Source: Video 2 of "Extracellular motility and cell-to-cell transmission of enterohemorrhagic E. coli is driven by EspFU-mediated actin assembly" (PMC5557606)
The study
The authors compare two ways that pathogenic E. coli (EPEC and EHEC) make host cells build actin "pedestals" under attached bacteria, and ask what pedestals do during infection of cultured cells. The bacteria stay outside the host cells.

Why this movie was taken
To watch infection of a polarized epithelial monolayer live. Host cells are JEG-3 (human placental epithelial). The bacteria are KC12+EspFU, an EPEC strain carrying EHEC Tir and intimin plus a plasmid for the EHEC effector EspFU, so it makes pedestals by the EHEC pathway. Imaging began after 6 h of infection, at 37°C, by 20x phase contrast; there is no fluorescent marker and actin is not labelled. Images were taken every 45 s; the related figure gives 2.5 h of imaging. Playback is 20 frames/s. The wide view has a clock starting at 00:00:00 and a 100 µm scale bar. Enlarged inset movies are included: (i) a bacterial group the authors call a macrocolony, (ii) and (iii) bacteria at cell junctions. The last frame is an enlarged view without clock or scale bar, probably inset (iii).

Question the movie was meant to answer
How do attached bacteria and bacterial groups behave over time on the monolayer, including near borders between host cells?

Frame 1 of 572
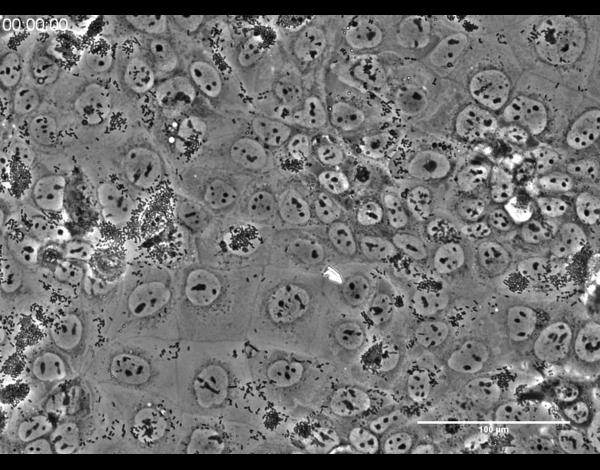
The system is a sheet of JEG-3 placental epithelial cells with extracellular E. coli living on its surface. The host cells lie flat and joined edge to edge: phase contrast shows oval nuclei with dense nucleoli and, where cells are widest, thin straight borders.

From other work, attached bacteria inject Tir through a type III secretion system; Tir inserts into the host membrane and binds intimin on the bacterium. In this EHEC-type pathway, Tir recruits host IRSp53/IRTKS, which bring in EspFU; EspFU activates N-WASP, and Arp2/3 then builds the actin pedestal. Because actin keeps turning over, a pedestal can carry its bacterium across the cell surface. The movie can test whether bacteria and groups move, spread or cross cell borders, though pedestals themselves are not visible here.

After 6 h, infection is well established but patchy. Short, phase-dense rods sit singly, in loose groups and in packed clusters of dozens, probably grown largely by division of attached founders, though clumped arrival could also contribute. Some host cells carry almost none, while others are nearly covered. Most host cells remain spread, but a few heavily colonized areas look bright and thickened, possibly from rounding or damaged cells. One still frame cannot show whether any group is moving.

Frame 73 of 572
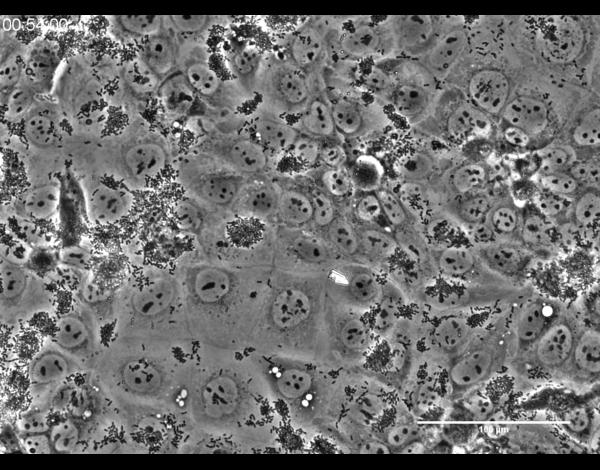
The attached bacteria are multiplying faster than they disperse, so over 54 minutes their scattered groups become larger, denser macrocolonies. The group over a nucleus near the centre of the sheet fills in and widens while keeping its place. At the right edge, two neighbouring groups enlarge steadily until they nearly merge. Division of attached cells, with daughters held by Tir–intimin binding, probably explains most of this; local gathering or new arrivals may add to it. Between some host cells, short files of rods appear alongside compact clumps, possibly following borders, but individual bacteria cannot be tracked across these intervals, so pedestal-driven movement is still unproven.

Most host cells stay spread, but stress is local. A cell above the centre rounds up within about 9 minutes and remains round; mitosis or death could explain this. An already dark, heavily colonized cell on the left narrows into a spindle, suggesting retraction, and a few bright spheres appear, possibly blebs.

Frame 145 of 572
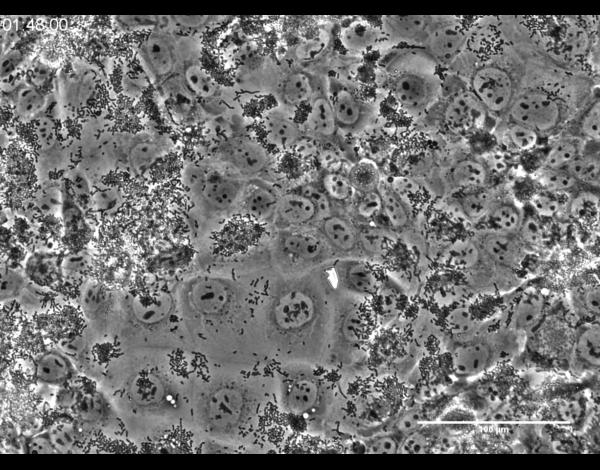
Bacterial growth now comes with visible spreading, while some host cells fail. The macrocolony over the nucleus near the centre of the sheet stays on the same host cell but widens into a looser patch with separable rods at its margin. On a sparsely colonized large cell below it, a tiny group becomes a scattered cluster of roughly twenty. Repeated division could supply these bacteria; pedestal-driven motility probably helps separate daughters, although pushing by growth could also do so. Larger colonies on both sides of the sheet turn brighter and less sharply focused, perhaps because they pile up or their host cells lift.

The rounded cell's bright halo is still thick at 1:21 but thins to a narrow arc by about 1:39, while its body turns paler and grainy without visible daughters, favouring death over mitosis. At lower right, a spread cell keeps a clear nucleus until about 1:39. Its nucleoli then fade and are gone by about 1:46, the nucleus turns evenly grainy, and its outline blurs by 1:48 as dark bodies begin to show at the cell's edge. Nucleoli also dissolve on entry to mitosis, but losing the outline within minutes fits death better; the cause is unproven. Many colonized cells remain spread.

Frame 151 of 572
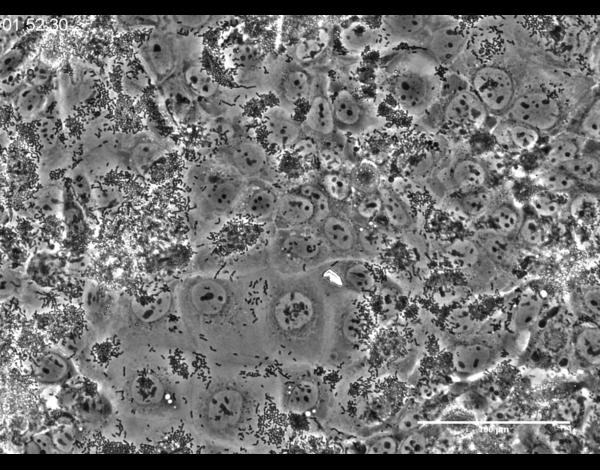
The failing host cell at lower right now breaks down, while a few bacteria join the nearly bare cells from outside. Over 4.5 minutes that cell's grainy nuclear region shrinks inward and several dark, rounded bodies stand out around it, probably condensed or detached fragments, so death is now much more likely than mitosis. The rounded cell above the centre hardly changes: it stays round and grainy, with a narrow bright arc.

On the large, sparsely colonized cells, the number of isolated rods rises little, because most were already there and held their places. A few newcomers do appear, mainly short chains: one reaches the bare surface by about 1:50 and stays, and longer ones turn up beside the macrocolony's host from about 1:52. Chains arriving ready-made, within one or two frames, cannot come from division in place, so bacteria shed from colonies or drifting in the medium have probably settled; firm attachment is not yet shown.

The macrocolony over the central nucleus holds its position, consistent with intimin-Tir anchoring, while the looser cluster on the large cell opens slightly. Growth, local crawling or sliding could each do this.

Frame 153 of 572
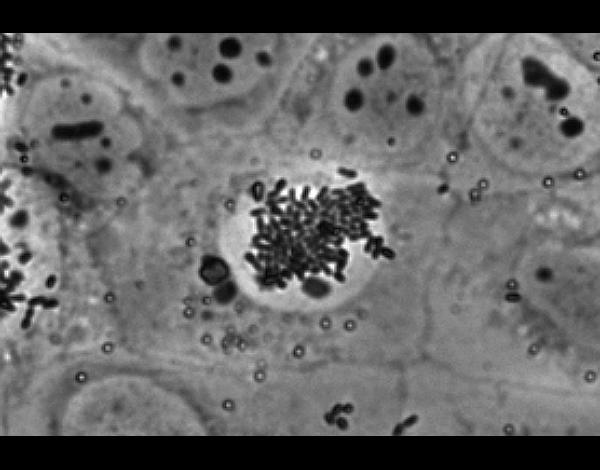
The macrocolony over the central nucleus is now seen at the level of single bacteria. This is an enlarged replay of the same field that goes back to about 0:11, which the matching host nuclei, borders and colony shape confirm, so the tighter packing and sparser surroundings are an earlier stage and not a contraction.

Roughly a hundred rods crowd over one host cell's nuclear region, mostly side by side with some overlap. This largely flat arrangement fits daughters held to the host membrane by intimin-Tir after repeated division. A few rods sit at or just beyond the margin, where crawling or growth pressure could move them outward. The colony lies well inside the thin borders visible to its right and below, so it has not crossed into those neighbours.

The host cell still looks spread, with a dark oval beneath the colony's lower edge that is probably a nucleolus. Neighbouring nuclei have clear outlines and compact nucleoli, so local colonization is not accompanied by obvious collapse here.

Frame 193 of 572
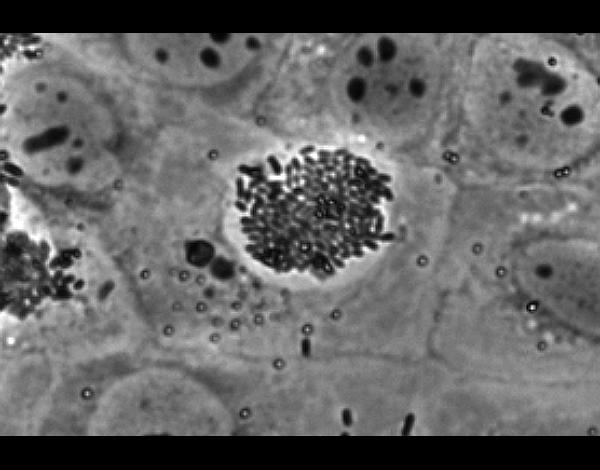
The macrocolony keeps growing as one anchored sheet, widening by about a third to a half, from roughly 220 to 300 µm² or slightly more, between 0:11 and 0:41. That is plausible for E. coli dividing at 37°C, though slower than one area doubling. The rods stay packed, fill the gaps and almost cover the probable nucleolus. Rods projecting at the right and upper left are mostly absorbed as the edge fills in, so they were not escapees. Division with intimin-Tir retention probably dominates; pedestal motility may help rods rearrange, but no net migration shows. The colony still does not cross its host's borders.

On the cell to the left, loose rods become a dense clump late in the interval. Their visible number rises too steeply for division alone, so rods probably gathered or shifted in from outside the view. That cell also brightens around the clump, perhaps rounding locally. The small group on the lower cell loosens and partly leaves view, while a lone rod newly appears near the lower border, probably settled from the medium.

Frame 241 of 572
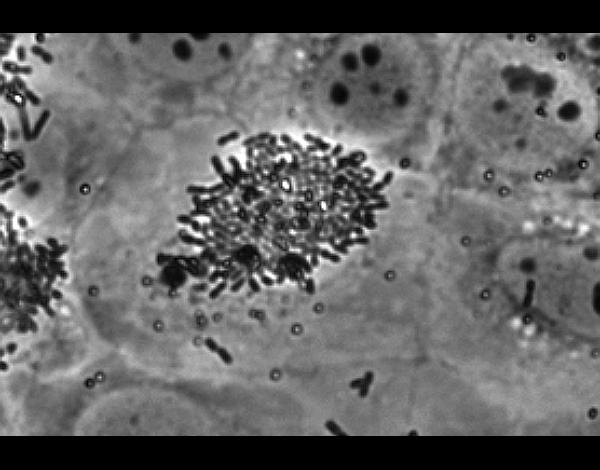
The macrocolony is changing from a compact clump into a broader, looser sheet, with growth now matched by rearrangement at its edge. Its footprint grows by roughly half in 36 minutes, between 0:41 and 1:17. Rods increasingly point outward, gaps open between them, and the bright rim thins, suggesting that the colony flattens as it spreads. Even allowing for slight tissue drift, it spreads farthest down and left, covering round dark bodies, probably nucleoli, that had been outside it. Growth pressure could splay the rods, and pedestal motility probably helps, but each remains close to the mass. The colony nears the upper-right junction without clearly crossing it.

The left neighbour shifts away as the colony's host occupies more of the space between them, so the host sheet is remodelling too. Rods also gather over that neighbour's nucleus from its far side. Below the colony, a probably persistent lone rod reorients, lengthens and becomes a two-part chain, consistent with division while attached.

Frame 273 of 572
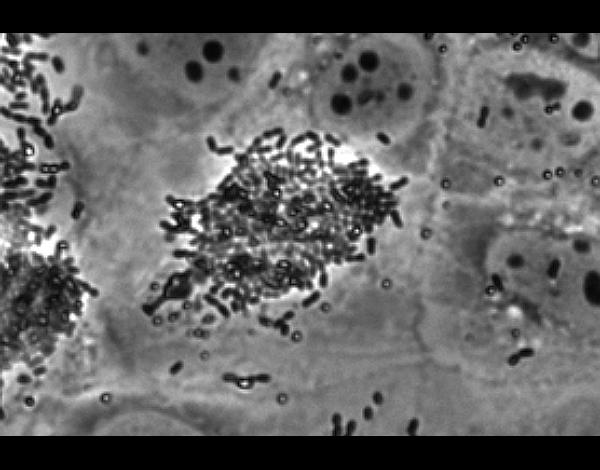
Daughter bacteria are now separating across single host cells, while the macrocolony's own growth slows to roughly a fifth more area in 24 minutes, between 1:17 and 1:41. On the right-hand cell, one long rod over the nucleus becomes two within about 8 minutes. They then turn and drift apart without leaving that cell, which suggests division followed by short crawling, probably on pedestals.

Other solitary rods appear early on the upper-right neighbour and near the colony's upper-right margin, then stay local while changing orientation. This suggests settled bacteria held by intimin-Tir but free to turn or be moved; the second could instead have left the colony.

The colony's rim loosens further, with gaps opening at its top, and a short chain over the lower-left dark body, probably a nucleolus, swings from upward to downward. The left clump enlarges up to the intervening border without clearly crossing it. That border moves back toward the colony, so the neighbour's earlier retreat was not lasting.

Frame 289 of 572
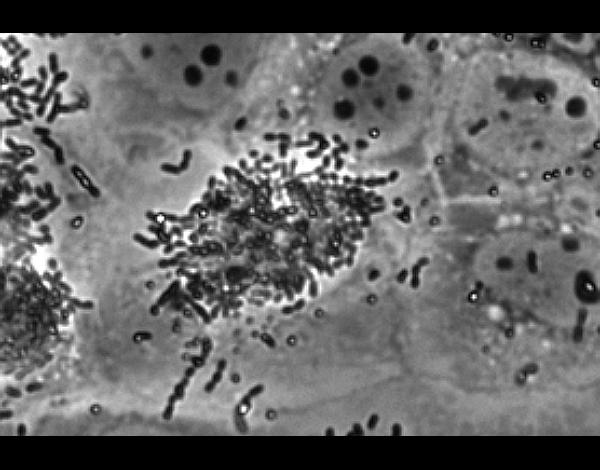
The macrocolony is now losing coherence at its rim rather than gaining much area: its footprint stays similar over the last 12 minutes, to 1:53, while the upper edge breaks into separated rods. Division probably continues, with more daughters going into dispersal.

The clearest case is a V-shaped pair that starts against the upper-left margin. It moves away steadily, about two rod lengths (roughly 7 µm) relative to the stable host nucleoli, and keeps its shape. That is about 0.6 µm/min, within the 0.40–2.09 µm/min reported for labelled EPEC pedestals (PMC6310289). Slow, directed movement of a linked pair on one host cell therefore fits pedestal-driven crawling, although membrane flow or pushing by the widening left flank could contribute. By contrast, the long chains below the lower-left margin appear within a few minutes, too fast for growth in place, so they were probably shed from the colony or settled from the medium. New rods on the right toward the junction could have either origin.

The chain on the lower host surface and one beside the left group swing but stay local, as if anchored and pivoting. No clear border crossing is visible.

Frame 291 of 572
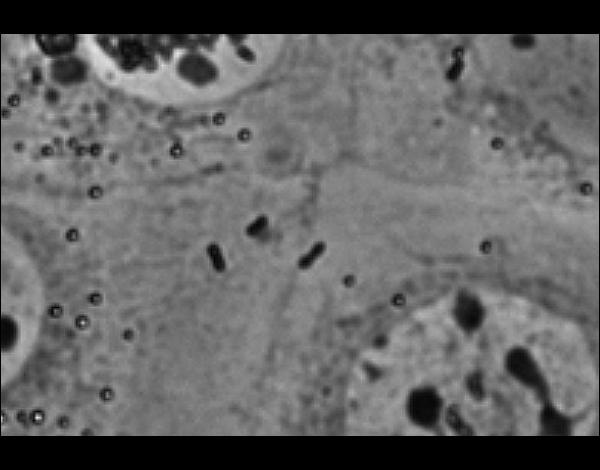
The infection is now seen at its sparsest, where a few bacteria sit on thin host margins near a meeting point of cell borders. This is an enlarged replay that returns to the start of imaging, about 0:01, on the host cells just below and to the right of the macrocolony. Three separate short rods lie just below the faint junction, far from the nuclei. The rightmost lies close to the border running down from it, and the other two appear to be on the cell to its left. They could be daughters of one founder that moved apart, or independent arrivals.

Across the one 45 s step within this view, the two outer rods stay put while the middle one tilts in place, with a blurred shadow beside it. That fits attachment with freedom to pivot, perhaps with one end raised, but shows no crawling or crossing yet. The dense group over the nuclear region of the upper-left cell is the macrocolony itself, at its earliest stage, so neighbouring cells are very unevenly colonized from the outset.

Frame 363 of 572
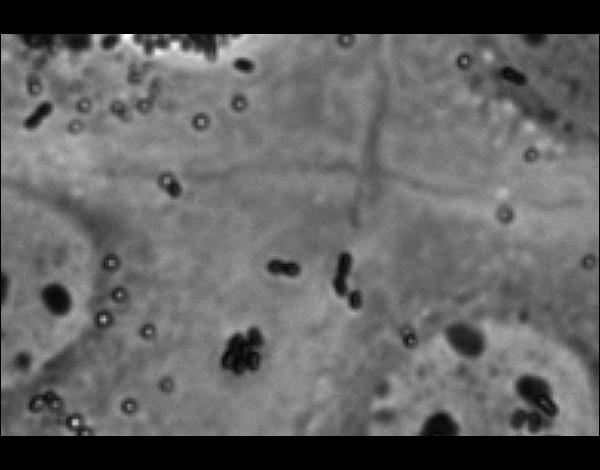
The bacteria near this junction are both multiplying and moving, so founders on one host margin are becoming separate small groups. Over 54 minutes, to about 0:55, three rods become about a dozen, close to two doublings, which division alone could supply. The left and middle rods gather early into one cluster. In the second half, that cluster travels about three rod lengths away from the junction, relative to the lower-right nucleus, roughly 0.4 µm/min, while one member is left behind and becomes constricted, apparently dividing. Such slow, divergent paths fit pedestal-driven crawling, although host membrane flow may contribute.

The right-hand rod yields a short chain aligned with the border below the junction. Its shorter member swings from one side of the longer rod to the other, possibly crossing the border, but the border is too faint there to prove it.

Elsewhere, a rod appears on the right and is gone within minutes, suggesting weak attachment, while others appear late on the upper-left cell, probably new arrivals. The host borders stay joined.

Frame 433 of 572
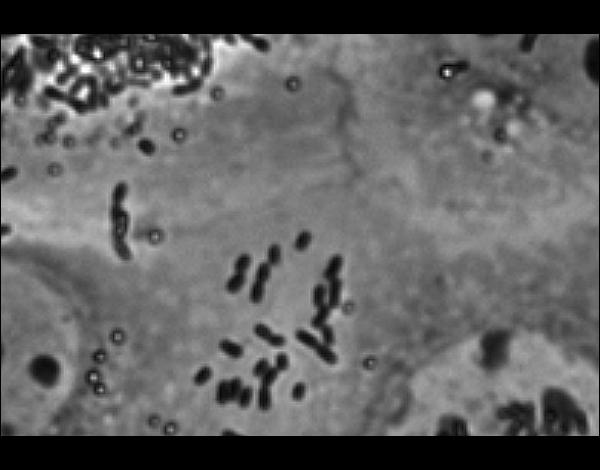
The bacteria on the host margin are both dividing and dispersing, turning compact groups into a loose colony of separate rods. The tight cluster opens within the first 17 minutes, so its earlier gathering was reversible. Over the full 52 minutes, to about 1:47, about a dozen bacteria become a little over twenty, close to one doubling, which division could supply, although a rod that appears below the junction between two frames and stays probably settled there. Gaps open in several directions while the lower-right nucleus barely shifts, which favours individual crawling, probably pedestal-driven, over simple pushing by growth. The left nucleus does move away from the junction, so host remodelling may contribute.

The chain along the former border line instead lengthens in file. In the last minute or two, a linked pair that was drifting over the cell to its right comes to rest at the chain's lower end; it is a visitor and not the chain splaying. With the border there no longer visible, crossing remains unproven.

On the upper-left cell, the dense nuclear group expands and brightens at its edge, suggesting piling or host thickening. Nearby chains change shape, and the last spans the probable border, but none can be followed across it.

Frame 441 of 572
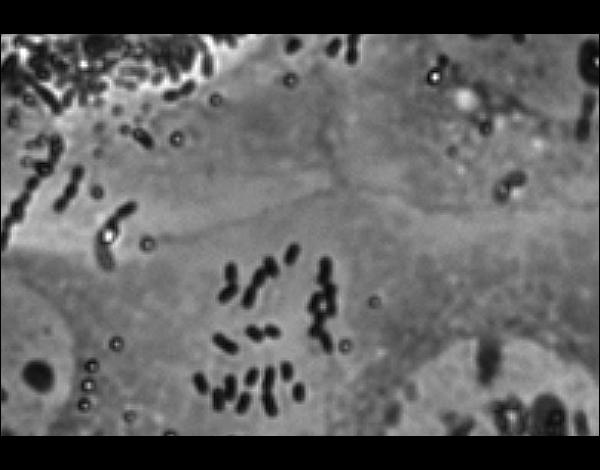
Two populations now behave differently: the colony on the host margin rearranges in place, while loosely held bacteria come and go within single intervals. Over 6 minutes, to 1:53, the colony's lower cluster keeps about nine rods but opens into a row, with several rods turning upright. Movement without added members fits pivoting and short crawling, probably on pedestals, rather than growth pressure.

The linked pair resting at the lower end of the right-hand chain swings sideways, then is gone within about 2 minutes while the chain stays, as expected for a weakly attached visitor.

On the upper-left cell, a long chain and a shorter one appear late, far too fast for division, and a blurred rod beside them suggests bacteria drifting in from the medium. The chain spanning the border there bends but stays put. Borders meeting at the junction are clearer and still joined, and the colony remains below them.

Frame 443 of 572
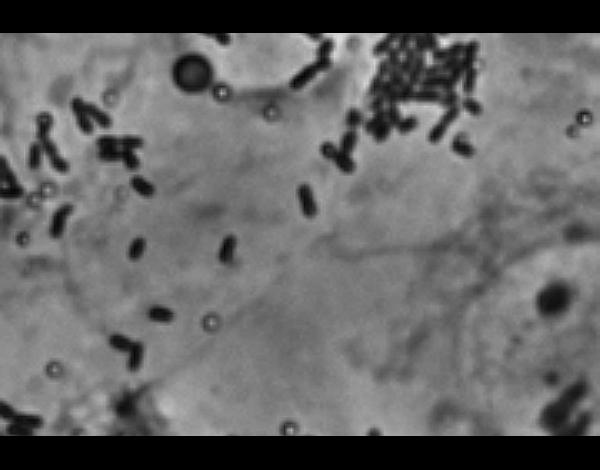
The bacteria here show two modes of colonization side by side: a packed group of several dozen and, on the host surface around it, scattered singles, pairs and small clusters. This is a third enlarged replay, at about 0:11, of a separate region to the left of the first macrocolony, so the earlier colony has not been replaced. A faint border runs diagonally across the host sheet and continues toward the cell with the large nucleus. Most scattered rods lie on the colony's side of it, with an angled pair close to its lower end. A loose file of rods extends from the colony toward the border; these may be daughters leaving it or separate arrivals.

Across the one 45 s step in this view, nearly every bacterium holds its place, as expected for intimin-Tir attachment. One short rod swings its long axis and shifts by perhaps half its length, which fits pivoting on an attachment, though one step cannot show pedestal-driven crawling. No bacterium crosses the border.

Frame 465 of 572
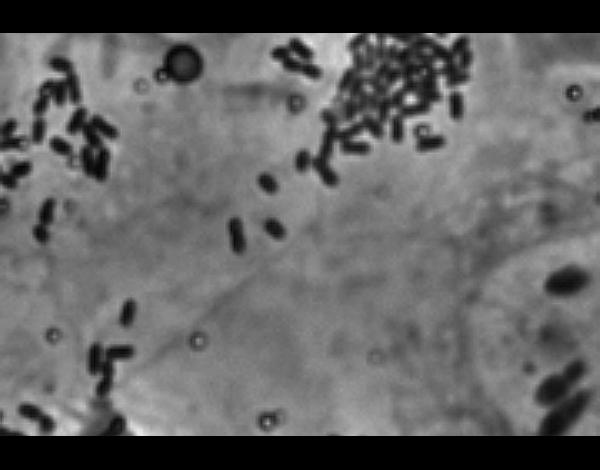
Division and local dispersal can now be followed in a single bacterium, the outermost rod of the file between colony and border. It pinches and splits within about 8 minutes, then its daughters turn and move about two rod lengths apart in the next 8. Separation this slow, on one host surface and without crowding, argues against growth pressure and fits pedestal-driven crawling, though membrane flow could contribute. A neighbouring rod lengthens and pivots but barely travels.

Midway, the border is seen to fork: besides the diagonal and the branch toward the large-nucleus cell, a third line runs up to the tip of the file. Three host cells therefore meet beside the colony, which may spread along or over that third border. On other epithelia, EPEC colonies form preferentially at such three-cell junctions (PMC5479554). The daughter nearer the fork ends close to it, without clearly crossing the diagonal.

The colony's packed rim opens into angled rods with gaps between them, while part of the file links back to it as a chain, so movement is not only outward. Near the border's lower end, a lone rod joins the angled pair. Another rod appears by the border and is gone within about 3 minutes, so was probably weakly attached.

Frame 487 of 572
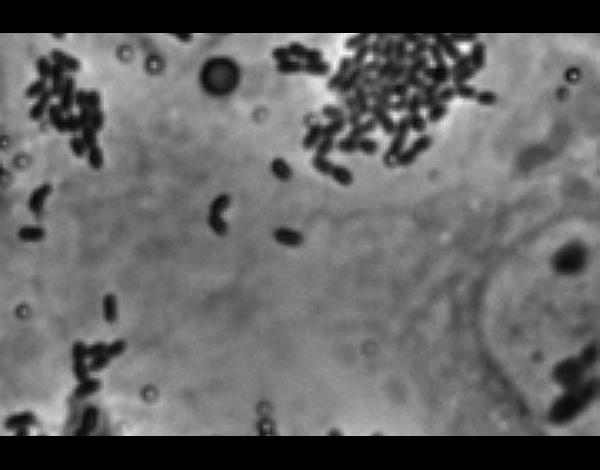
Attached bacteria are gathering as well as separating, so movement on the host surface is not simply outward. Over 16 minutes, to about 0:44, the two loose clusters on the left draw together into one compact group, closing gaps that growth pressure would tend to widen. Pedestal-driven crawling with contact between bacteria could do this, although host membrane flow may help.

Division continues. The elongated rod beside the earlier daughters constricts about halfway through, then bends into a hinge, suggesting new daughters still linked at one pole. The earlier daughters move about another rod length apart, and the linked pair on the far left separates as its lower member pivots.

The daughter nearest the border comes to lie at or beside the fork where borders meet, but the diagonal then fades, so crossing cannot be judged. The lower group shifts left together while the large nucleus moves slightly the other way, so host remodelling probably carries some bacteria. One rod appears and vanishes within about 5 minutes, consistent with weak attachment.

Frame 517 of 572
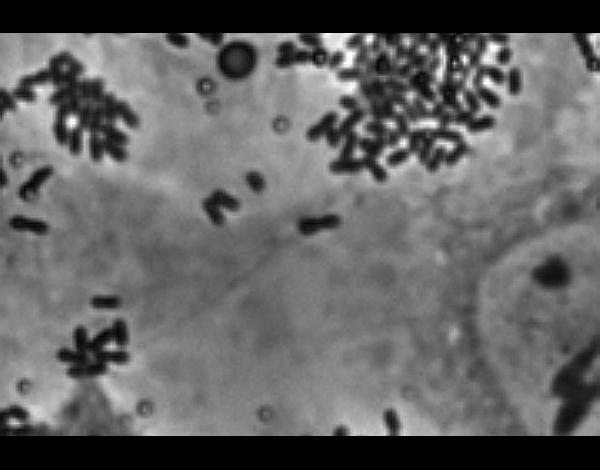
The bacteria keep dividing, but here one grows on at a host-cell border without clearly passing it. Over 22 minutes, to about 1:07, the daughter at the border turns across it and back, lengthens and becomes two-lobed, probably nearing division. It moves about one rod length but ends on the line of the reappearing border. That suggests continued attachment, though not whether the junction blocks it. Its former sister tips up within about 8 minutes and then probably joins the colony's edge; detachment is also possible.

A loose rod near the left group shifts several micrometres between frames, much faster than pedestal crawling, crosses toward the hinged pair and stays beside it for the last 2 minutes or so. Bacteria can therefore relocate by loosely held drifting before they settle.

The colony's rim opens, with a transient gap and rods turning outward. The left group fans out, so its earlier gathering was only partly maintained. Division with pivoting and short, probably pedestal-driven crawling fits both. The lower-left cluster gains a few rods and becomes star-shaped, while the rod above it rotates but stays local. A two-rod chain appears over the lower right and is gone within minutes, again suggesting weak attachment.

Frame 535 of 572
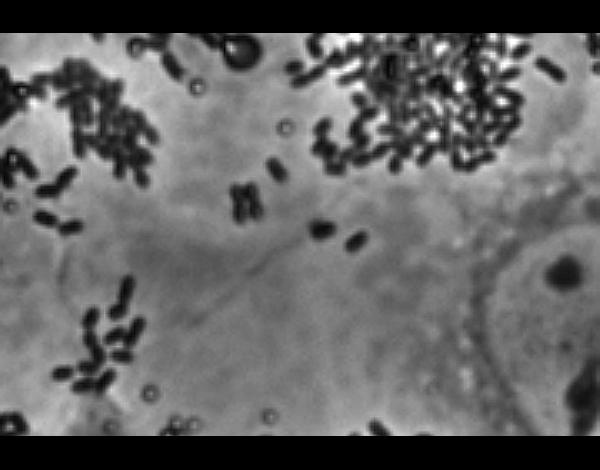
A bacterium at the host-cell border has now completed division, and its daughters separate where cells meet. The two-lobed rod splits about 6–9 minutes into this 13-minute interval. One daughter stays at the visible end of the border, darker and perhaps tilted, while the other turns and moves nearly a rod length away on the side opposite the colony. If the border continues straight, that daughter lies on the neighbouring host cell, the best crossing candidate so far. Division across the junction followed by short, probably pedestal-driven crawling could do this, but the border is not visible there.

The far-left rod also divides, while the hinged pair closes into two parallel, constricting rods. The small rod that settled beside them persists, pivots and lengthens, so it is now probably attached and growing. In the lower-left group, the solitary rod swings upright, constricts and joins the cluster as it loosens. The colony's rim keeps rearranging, while several unattached rods appear and vanish within minutes.

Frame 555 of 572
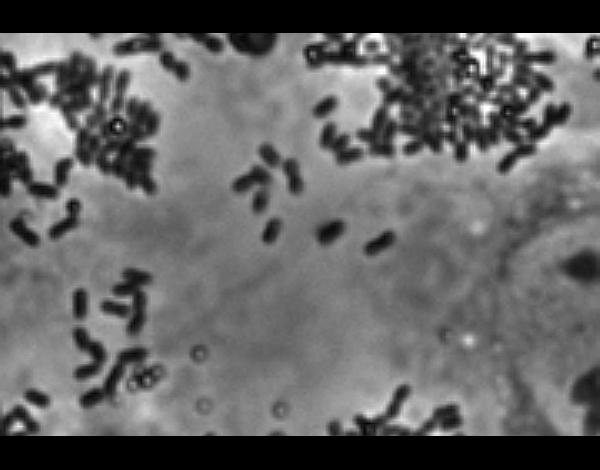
The attached bacteria keep dividing and separating, and the crossing candidate stays on the far side of the border. Over the first 12 of these 15 minutes it turns upright and moves about a rod length farther from its sister, from 3.5 to about 6 µm between centres, while lengthening from about 2.5 to 3.5 µm. It then swings back to about 5 µm away, so its movement is not simply outward. The large nucleus barely shifts early on, so pedestal-driven crawling is more likely than host drift there. Its sister remains at the border's end, as if anchored. In some frames a faint line runs through the sister and on under the colony's edge, leaving the candidate beyond it, but the line comes and goes and the move across was not seen.

One of the two parallel rods splits within about 5 minutes, and its daughters spread apart beside the still-joined rod. Their neighbour swings sideways and back, then lengthens and constricts. A rod below them appears within the last 2 minutes, so it probably arrived from elsewhere.

The macrocolony extends toward the large-nucleus cell as gaps widen at its opposite rim. The lower-left cluster loosens too, while rods accumulate at the bottom of the view too fast for division alone, suggesting gathering or settling.

